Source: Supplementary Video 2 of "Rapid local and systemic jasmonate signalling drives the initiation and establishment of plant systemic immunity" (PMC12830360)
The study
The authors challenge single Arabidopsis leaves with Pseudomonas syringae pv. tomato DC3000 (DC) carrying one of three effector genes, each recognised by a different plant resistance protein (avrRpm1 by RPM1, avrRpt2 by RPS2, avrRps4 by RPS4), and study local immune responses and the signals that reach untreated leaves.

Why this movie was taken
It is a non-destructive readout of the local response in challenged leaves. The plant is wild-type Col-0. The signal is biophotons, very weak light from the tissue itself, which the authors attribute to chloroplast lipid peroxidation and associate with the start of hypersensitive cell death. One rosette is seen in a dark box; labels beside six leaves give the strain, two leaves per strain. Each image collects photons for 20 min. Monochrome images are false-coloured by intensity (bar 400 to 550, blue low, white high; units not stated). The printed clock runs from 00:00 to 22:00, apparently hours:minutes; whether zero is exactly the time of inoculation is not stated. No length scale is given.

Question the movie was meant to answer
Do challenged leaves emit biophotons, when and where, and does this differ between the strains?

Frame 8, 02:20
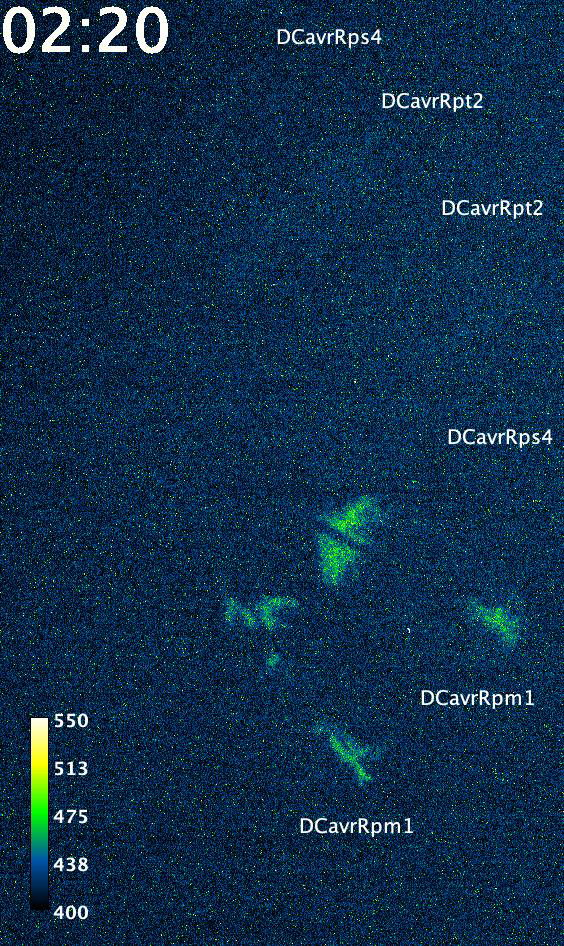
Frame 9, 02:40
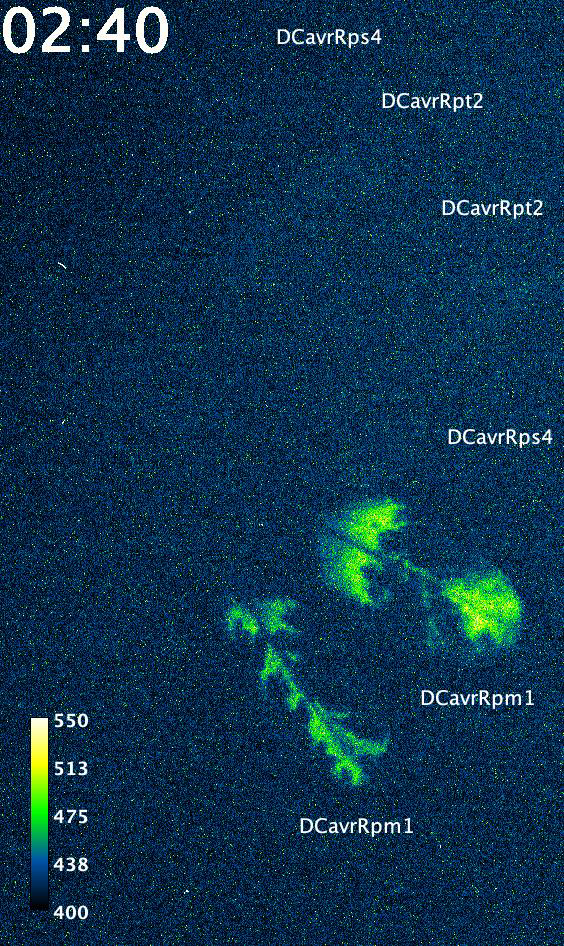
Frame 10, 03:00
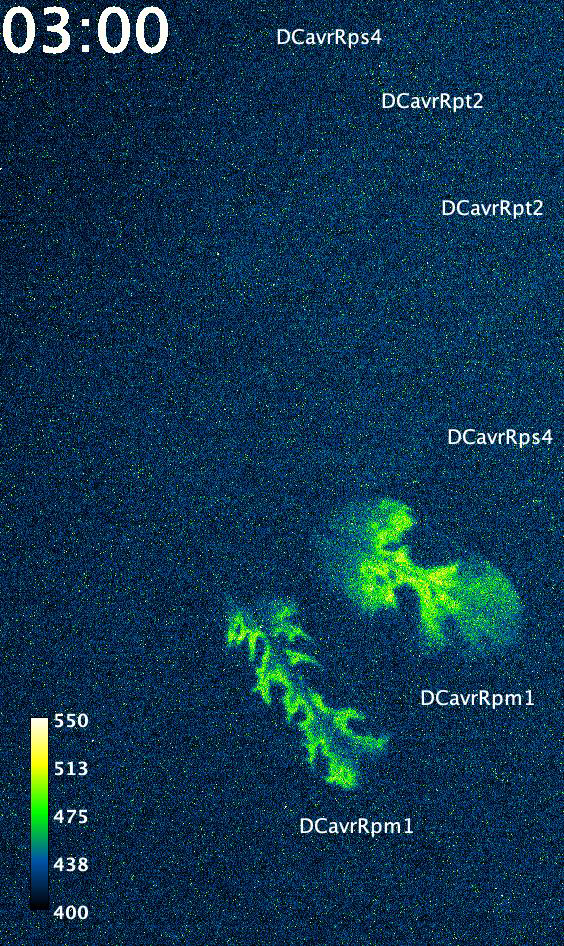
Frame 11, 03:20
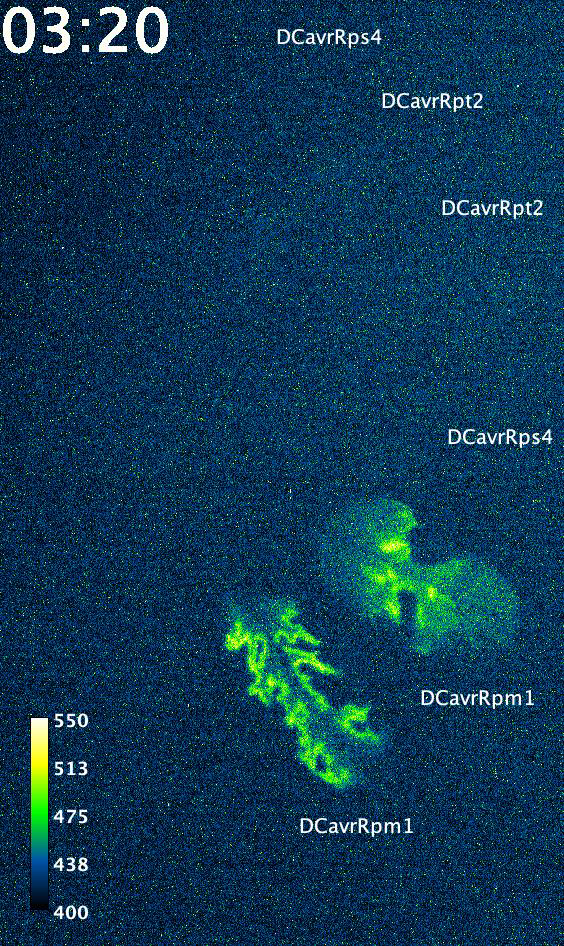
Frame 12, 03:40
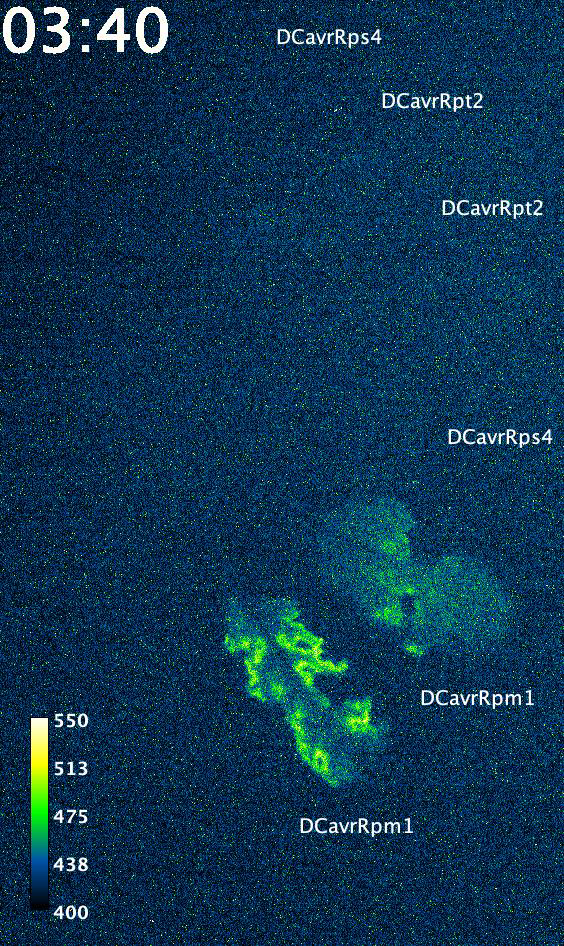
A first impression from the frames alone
Biophoton burst times are widely separated by effector: AvrRpm1 near 02:00, AvrRpt2 near 09:00, AvrRps4 near 14:00. Frames: both AvrRpm1 blades light by 02:00-02:20. AvrRpt2 becomes focal at about 08:40-09:20 and is bright by 11:00. AvrRps4 is faint at 13:20-14:20 and bright by 15:00. Both AvrRpm1 leaves start together and both AvrRps4 leaves start within about an hour of each other, although the leaves differ in age and position. Established: ion leakage in Col-0 has the order RPM1 before RPS2. Inference: commitment to chloroplast lipid peroxidation carries a receptor-specific delay. Effector delivery or expression could set the delay instead.

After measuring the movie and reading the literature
Leaf glow timing depends on bacterial effector
Leaves given bacteria with three different recognised effector proteins flare at very different times (about 2, 9 and 14 hours on the movie clock), an order the source paper already reports; the later leaves, including those with the slowest effector, already glow very faintly from about 9 to 10 hours.

Tests that would settle the cause of the delay (receptor mutants, dose series, effector-free and hrp leaves, one promoter for all effectors) cannot be run on this material. What can be checked is timing.

The timing is right. Of six challenged leaves on one plant, five show a lamina burst and all five follow the stated order. Both AvrRpm1 leaves start at 02:00, one AvrRpt2 leaf at 09:20, and the AvrRps4 leaves at 13:40 and 14:40; peaks are 03:00-03:20, 13:40 and 16:20-17:00. None of five control boxes meets the criterion. With so few leaves this exact order has a rank probability of 1/30, so the claim leans on repeats the authors report.

Evidence against a simple reading: one of two AvrRpt2 leaves never bursts and shows only a midrib trace; by peak the two late strains are only about three hours apart; and a sensitive line filter finds faint emission in both AvrRps4 leaves by frames 29-36 (2.2-3.4, against 0.8-1.5 in six control regions), when the AvrRpt2 midribs also light. The right AvrRps4 streak lies on the midrib and is not row noise; the top leaf fails a stricter trace rule. So the separation of AvrRpt2 from AvrRps4 belongs to the lamina burst, not to first detectable light. Whether the faint phase reflects recognition, DC3000 or handling is untested.

The main finding is already in the paper: text, video legend (~3, ~13, ~16 hpi), Extended Data Fig. 2 with stills of this movie, and the Reporting Summary, which says the order was consistent, exact times vary within about two hours, and some infiltrated leaves give no signal. Leaf collapse and Fv/Fm agree. Independent electrolyte leakage gives the same order (PMC4699783).

The interpretation is partly supported. Timing specific to the effector/receptor pair is supported; a receptor-intrinsic delay is not shown. Protoplast expression, without bacterial delivery, killed at 2 h with AvrRpm1 and 16 h with AvrRpt2, neither in receptor mutants (PMC3561149). That favours a post-delivery delay for this pair only, and includes effector accumulation. HR timing shifts with dose. Systemic JISS1 fires with AvrRps4 before AvrRpt2, which the authors discuss.

Verdict: true and already reported. What is left is first-light times and a faint early glow in one plant, to be tested with infiltrated effector-free leaves.

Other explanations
1. Delivery, expression or dose sets the delay (about 30% for AvrRpm1 vs AvrRpt2; open for AvrRps4). For: HR timing is dose-dependent for AvrRpm1; biophoton Methods give no inoculum. Against: protoplast result.
2. Leaf age, position or infiltration (about 5%). For: one plant, AvrRpt2 leaves disagree. Against: the two AvrRps4 leaves lie apart with both AvrRpt2 leaves between them, yet start within an hour; authors report a consistent order.
3. Generic DC3000 or handling emission (under 10% for bursts; a leading candidate for the faint 09:00-10:00 glow shared by both late strains). No effector-free leaf was filmed; untreated regions show none.
4. Artefact, background drift or threshold (under 2% for bursts). Against: empty controls.

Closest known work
Nearest: PMC12830360 (source, opened): same movie, same order; new here only earlier onset times and the faint early glow.
PMC4699783 (opened): electrolyte leakage in Col-0 with the same three effectors in DC3000, AvrRpm1 fast, AvrRpt2 after 8 h, AvrRps4 slightly later, dose-dependent timing for AvrRpm1; different readout.
PMC3561149 (opened): protoplasts, AvrRpm1 death at 2 h, AvrRpt2 at 16 h, lost in receptor mutants; no AvrRps4, no photons.
PMC7242080 (opened): inducible AvrRps4 gives ion leakage without macroscopic HR; no order comparison.
Source refs 20 and 21 on biophotons were not found and not opened; from memory only, the earlier work described R-gene-specific timing.

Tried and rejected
Row-noise stripe as cause of the right AvrRps4 streak: rejected. Isolated crossings at 17:00 and 20:20 (upper AvrRpt2) and 10:40 (top AvrRps4) not counted as onset. Small control components chosen on the same frames reached +4 to +7 in single frames, so component traces alone were not trusted; the line filter with region controls was added. Percentile trace without background removal abandoned, contaminated by labels and drift. Video 1 as a replicate: rejected, different systemic signal and order. My earlier view that the failing AvrRpt2 leaf is unreported: wrong, it is covered in the Reporting Summary.

